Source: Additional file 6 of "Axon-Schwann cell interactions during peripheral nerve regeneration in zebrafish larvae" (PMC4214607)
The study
The authors cut the posterior lateral line (pLL) nerve, a sensory nerve along the flank of living zebrafish larvae, with an electric pulse between its ganglion and the first sense organ (neuromast). They then follow the axons and their accompanying glia, the Schwann cells, and test what each contributes after injury.

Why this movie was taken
It belongs to experiments on larvae made to lack Schwann cells. Embryos were kept in AG1478, an ErbB inhibitor that blocks migration of Schwann cell precursors, from 10 to 58 hours post fertilization; the drug was then washed out and the nerve cut at 3 days. The neuroD:EGFP transgene labels pLL axons; Schwann cells are not labelled. The normal route of this nerve is the horizontal myoseptum. One greyscale view by epifluorescence, so out-of-focus glow is expected. Imaged from 29 to 34 hours post neurectomy in 23 frames; exact interval, scale and orientation are not stated for this movie.

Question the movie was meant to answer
How do cut pLL axons behave over time when Schwann cells are absent?

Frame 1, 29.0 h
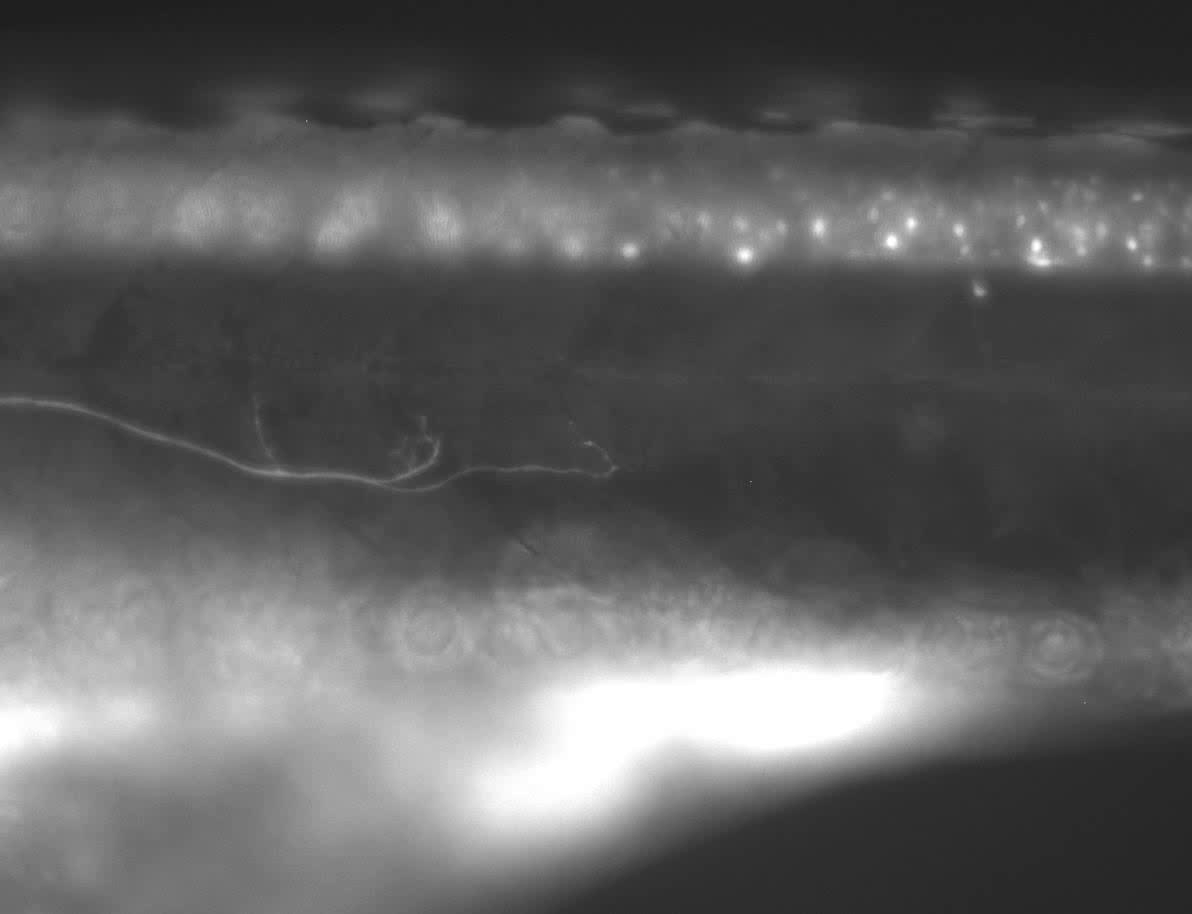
The posterior lateral line is a chain of sense organs along the flank. Its sensory neurons sit in a ganglion behind the ear, and each sends an axon tailward in one nerve, normally along the horizontal myoseptum between dorsal and ventral muscle. Schwann cells migrate along these axons and wrap them. In fish with Schwann cells, stumps distal to a cut degenerate and are cleared, and the regrowing axons follow stripes of surviving Schwann cells along the old path [PMC12848573]. ErbB signalling was blocked here while the glial precursors were migrating, so this movie asks what axons do with that partner missing.

About a day after the cut, the axons have already regrown but have not kept to one route. The neuroD:EGFP-labelled bundle, presumably coming from the ganglion side, slopes ventrally to about two thirds of a body segment below the likely level of the myoseptum, then splits. One thin branch leaves it dorsally, a second fascicle hooks back into a small tangle, and the longest axon runs on tailward before its tip doubles back dorsally; only a very faint trace lies beyond that bend. Growth capacity is evidently intact while directional cues seem weak. The tangle need not be an error, though: arbors on sense organs also loop and hook, and any organ here would be unlabelled. The spinal cord above also expresses the reporter; the ventral glare is probably yolk and gut autofluorescence.

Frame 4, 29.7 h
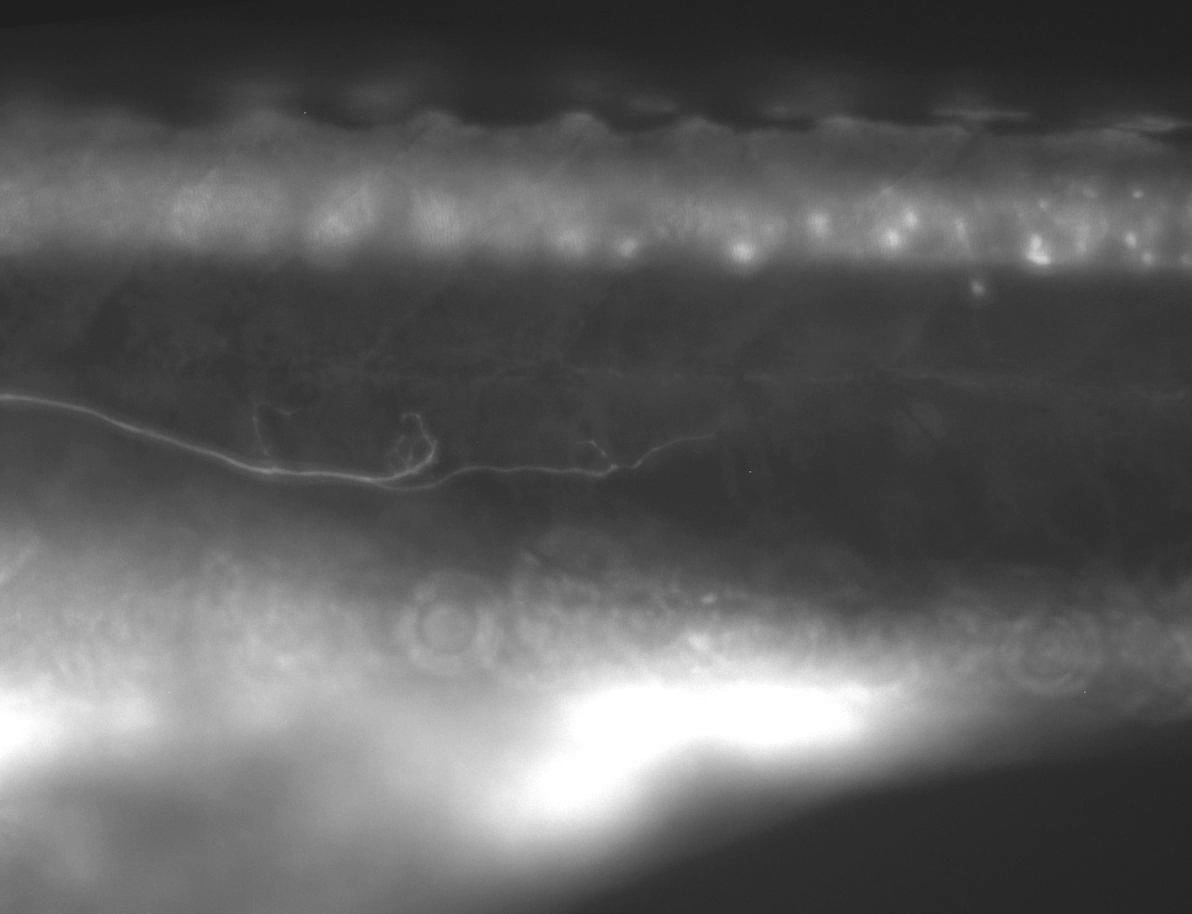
The axons are actively growing and exploring, so the earlier turns did not mark a halt. At the bend of the leading axon a new process emerges from the faint trace seen there, runs tailward and slightly dorsally for more than half a body segment within about half an hour, then stops lengthening and brightens. Meanwhile the process that had doubled back has lost its thin, beaded far end but keeps its brighter near part, still curled headward. The earlier "tip" is therefore better read as a branch point. Probably the growth cone split and one arm was stabilised by microtubules while the other drew back a little, although a second axon following the first and diverging at the bend would look the same. Focus has drifted a little, but stepwise lengthening favours real growth.

Nearer the ganglion, the thin dorsal branch now turns tailward at its top and the tangled fascicle has curled its end over into a loop, while the shared bundle holds still. Motility without Schwann cells is thus intact, but the axon ends do not agree on a heading.

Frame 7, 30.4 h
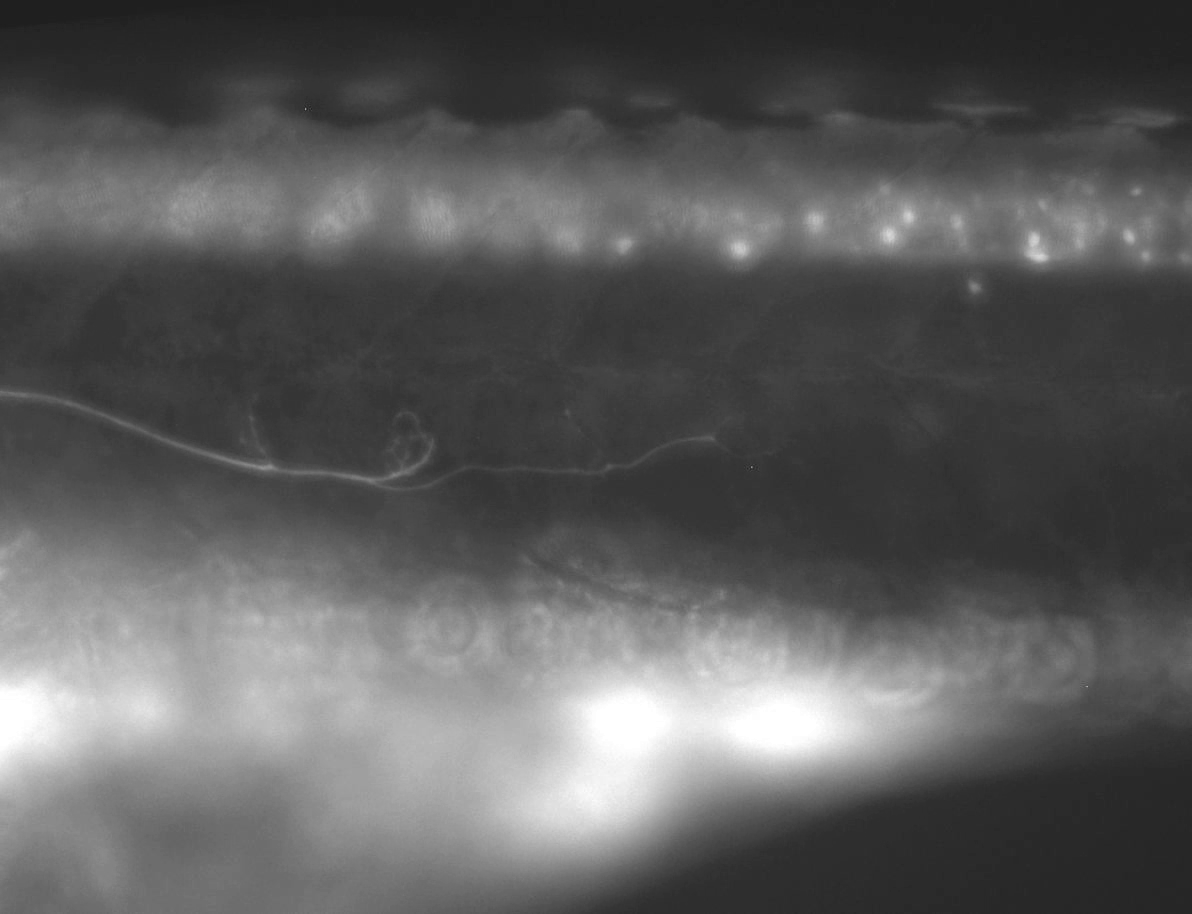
The leading axon is consolidating its newest path and sampling again at the end of it. The tailward process beyond the bend has become brighter and more continuous, as expected if microtubules and cytoplasm fill a thin extension, although slight focus drift may contribute. Its bright shaft has hardly lengthened; instead its end now gives off two very faint processes. One points dorsally and tailward; the other dips ventrally and then runs tailward, and has already gained about a third of a body segment. This is probably a growth cone splitting over ground with no favoured direction, but a second axon diverging there remains possible.

The older side branch is not simply withdrawing: it has uncurled and reached dorsally again, to about where its lost far end lay at the start, while thinning to a faint, beaded thread. It may be extending with little material, or being starved as the tailward arm gains.

Nearer the ganglion, the dorsal branch has lost its tailward turn and shows a second short process near its base, while the tangle keeps its loop. Exploration therefore continues, with no return to the myoseptum.

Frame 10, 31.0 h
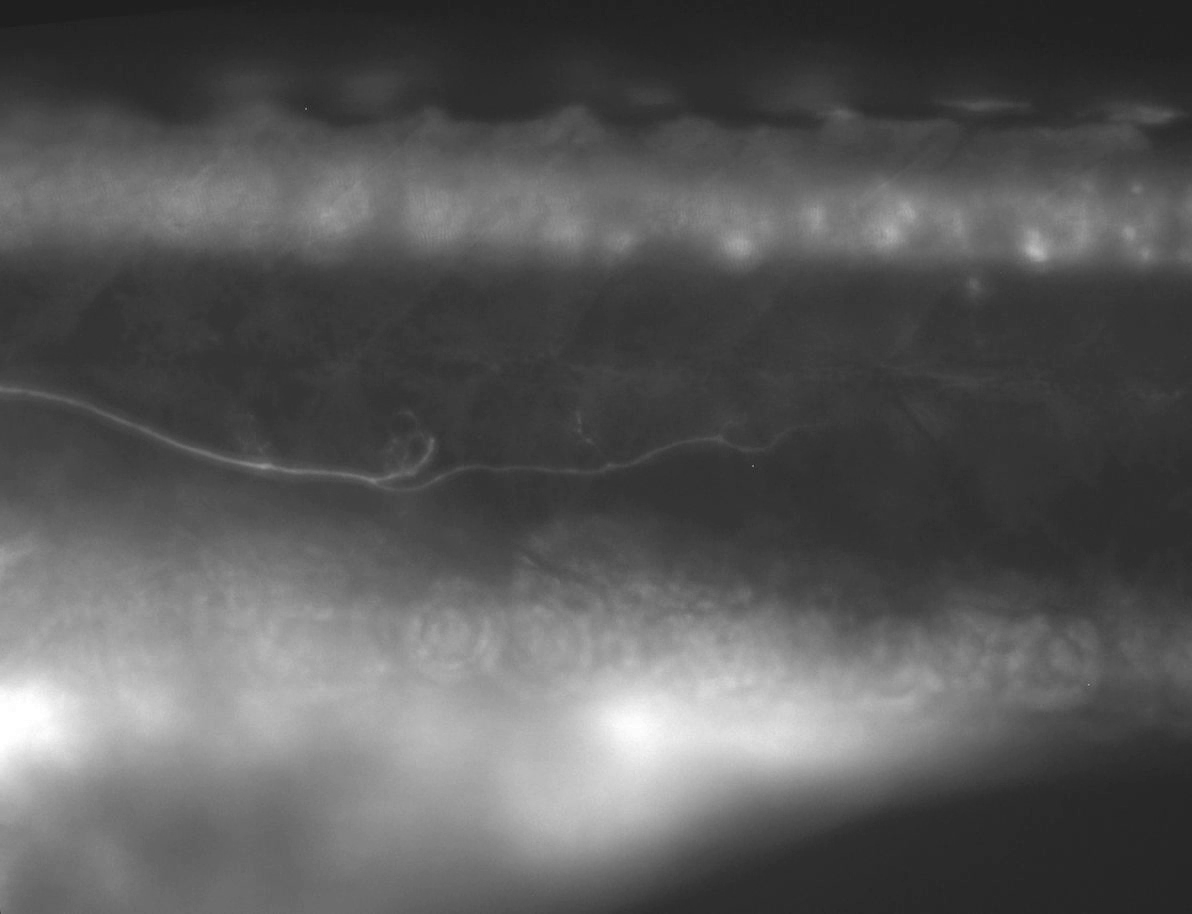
The leading axon is now investing mainly in the ventral arm of its split end, while the dorsal arm persists as a short curved spur. The ventral arm brightens and lengthens step by step: its end first turns dorsally with a small swelling, probably the growth cone, then runs on tailward behind a faint new tip. Probably microtubules entered and stabilised this arm first, though a following axon could also be thickening it. The dorsal arm neither lengthens much nor fades, so it has not lost its support and may still be sampling. The wavy course suggests that the growth cone keeps correcting its heading from local contacts; its dorsal turn brings it somewhat nearer the presumed myoseptum, but it has not rejoined it.

The older side branch is not gaining length. Its outer part forks briefly, then stands more upright with brighter beads, so it is still remodelling, and beading alone does not show that it is being lost. Nearer the ganglion, the tangle keeps its loop; the thin dorsal branch fades, but focus drift prevents calling this retraction.

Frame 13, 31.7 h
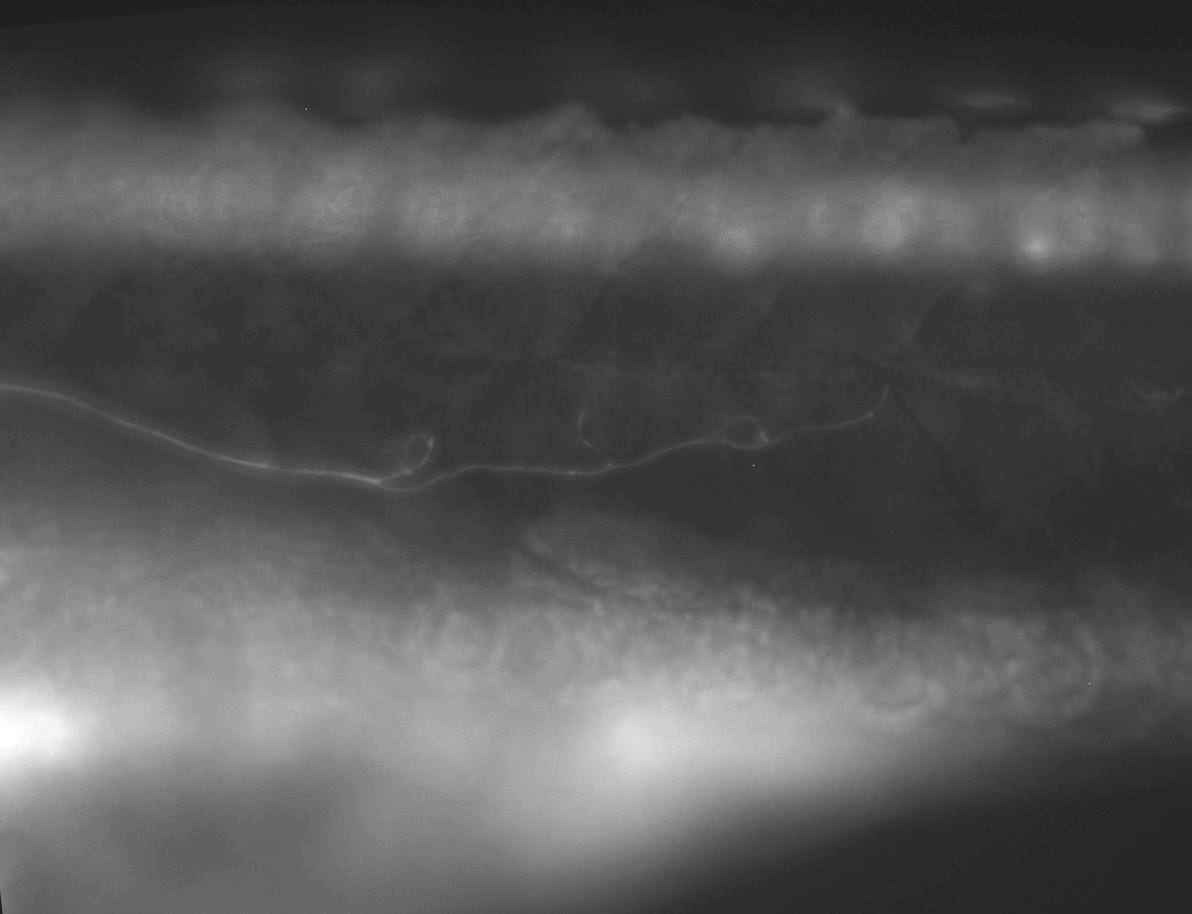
The leading axon is still advancing, and the two arms of its earlier split have come back together. The dorsal spur lengthens, arches over tailward and ventrally, and meets the main arm, closing a small loop with a bright spot where they touch. Without glia to follow, another axon is probably the most adhesive surface available, so the process may have rejoined it as a bundle, with its growth cone swelling at the contact. A simple crossing at different depths would look similar.

Beyond the loop, the main shaft brightens as its tip runs tailward, then bends sharply dorsally late in the interval. The bend lies beside an oblique line that is very probably a boundary between muscle segments, since it repeats the slope and spacing of others along the flank. The tip ends within about a tenth of a segment of the presumed myoseptum; whether it will follow that route is not yet clear.

The older side branch looks smoother and more curved. The tangle loses its outer arch step by step, beginning before the late focus shift and while the shared bundle holds its brightness, so part of this is probably retraction; one compact inner loop remains.

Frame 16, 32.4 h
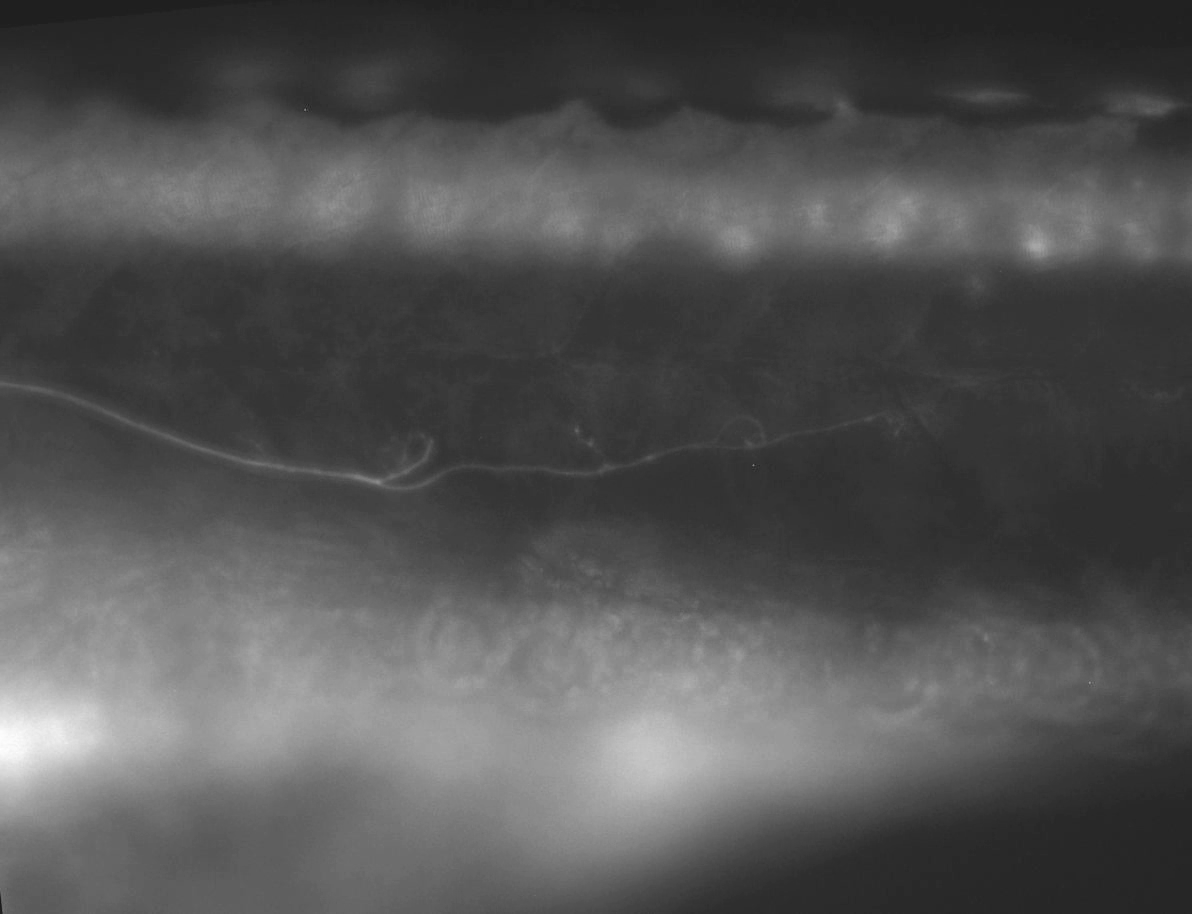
The leading axon has reversed its dorsal turn and now probes ventrally and tailward, so its approach to the myoseptum was only a trial. The tip forks beside the segment boundary, then the dorsal process disappears and short, faint processes spread from the end instead, with little net advance. The growth cone has probably slowed and widened there, sampling a change in substrate without glia to carry it across. Behind it the shaft runs straighter, perhaps because the tip is pulling.

The arm that closed the loop has not clearly bundled with the main shaft: its end hooks back headward inside the loop, then draws in again toward the contact, which favours continued wandering after contact. By the end of the interval a bright swelling sits on the shaft tailward of the older side branch. It could be local cargo, or a growth cone following the first axon.

The older side branch has shortened and broken up into separate beads, more consistent with withdrawal or local degeneration than before, though its connecting threads may be too faint to see. Nearer the ganglion, the tangle opens from a closed loop into a hook with a fine inner thread, while the shared bundle stays stable.

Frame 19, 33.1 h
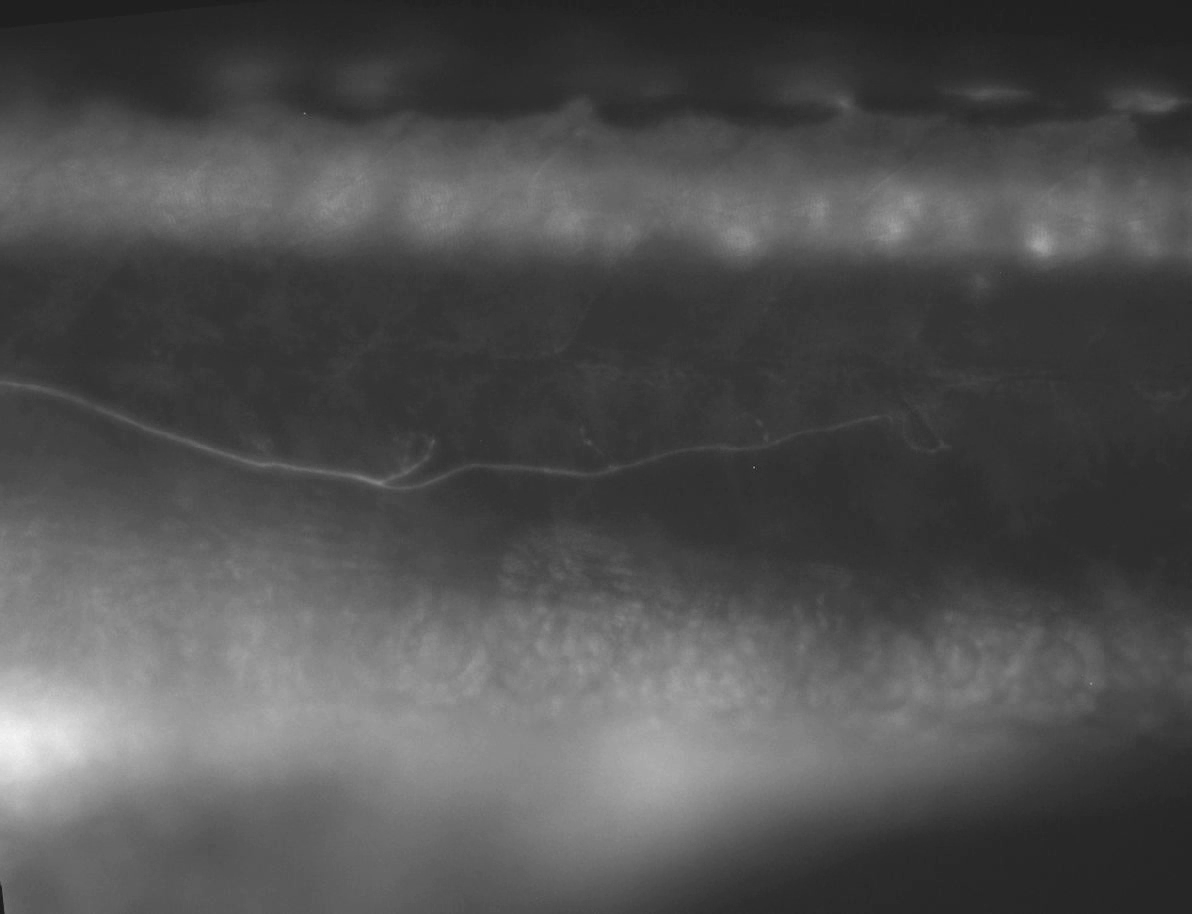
The leading axon has resumed its advance, now turning ventrally and tailward along the near side of the segment boundary and then across it. One of the short processes at its end lengthens steadily, bends round, and by the end of the interval carries a small bright tip just beyond the line. A faint strand on the far side of the boundary seems to meet this tip. It may be a second process, but a glow lay along that edge before the axon arrived, so it is more probably the edge of the muscle segment, and the dark gap is the boundary itself. The new heading leads away from the presumed myoseptum, so crossing the boundary did not restore the normal route.

Behind the tip, the arm that formed the small loop loses its arch and is reduced to a beaded stub, which suggests withdrawal or local breakdown, although slight dimming exaggerates the loss. The swelling on the shaft seems to move tailward at roughly two thirds of a segment per hour while it spreads and fades, as moving cargo or a passing wave of cytoplasm might. The older side branch remains short and beaded, and the tangle is reduced mainly to a short spur with faint inner threads. The main shaft persists while side processes are pruned, so growth continues by trial and error.

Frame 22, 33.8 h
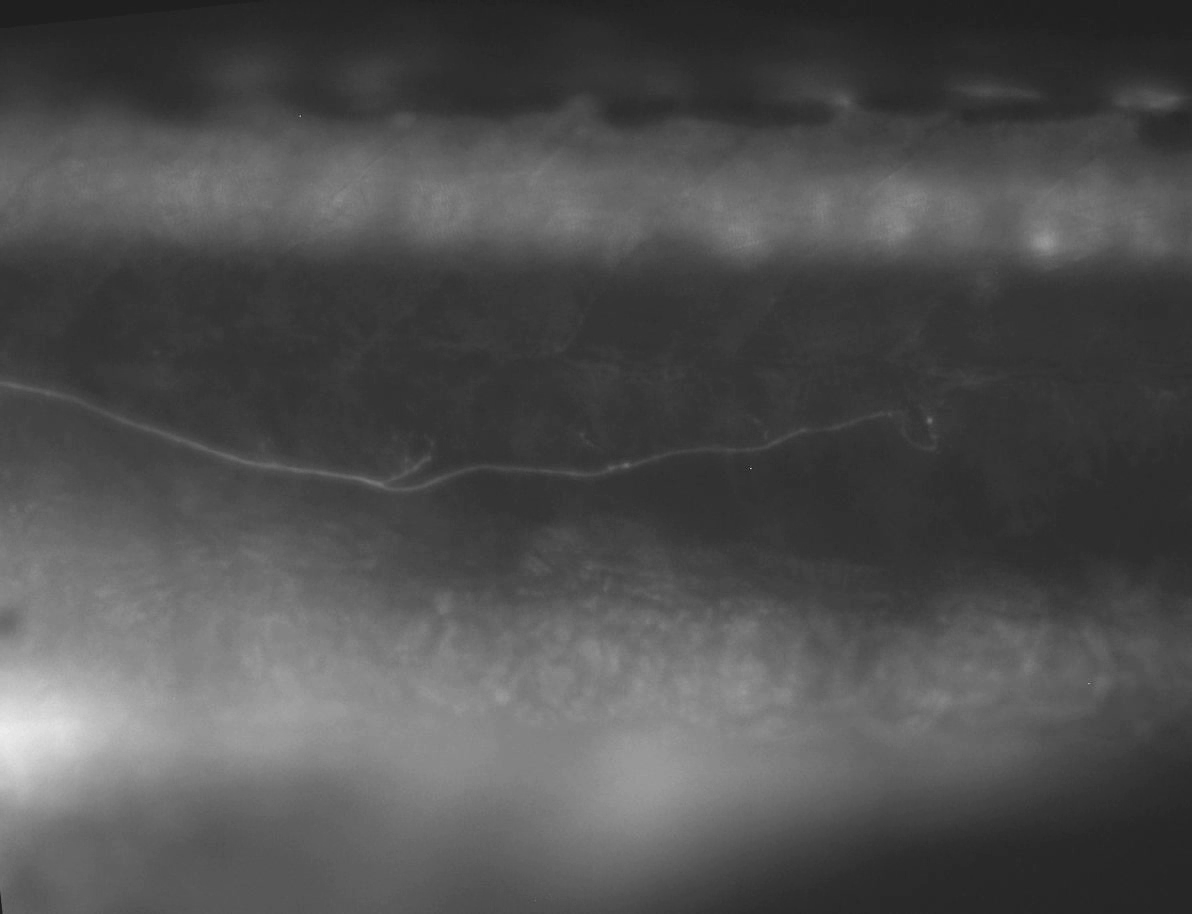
The leading axon has stopped gaining ground tailward, and its end is turning back dorsally instead. The small spike beyond the segment boundary is withdrawn and the end rounds into a bright club. Beads then appear farther and farther dorsally along the far side of the boundary, the last one very bright, so the process is probably hooking back toward the myoseptum along that edge, with the bead as its growth cone or a varicosity. The axon has thus run down one side of the boundary and started up the other, as if following its edges rather than the line of the nerve.

On the shaft, just tailward of the older side branch's base, a swelling brightens stepwise. By the end it has separated from the steady bead that marks the branch point and lies slightly farther tailward. A second growth cone following the first axon would explain this, as would local build-up of cargo or of material from the shrinking branch; it has moved too little to decide.

The older branch and the loop's stub persist faintly. The tangle's spur keeps its upright tip, but the tip dims abruptly in the last step, when a focus change could contribute. The main shaft stays intact, still without rejoining the presumed myoseptum.

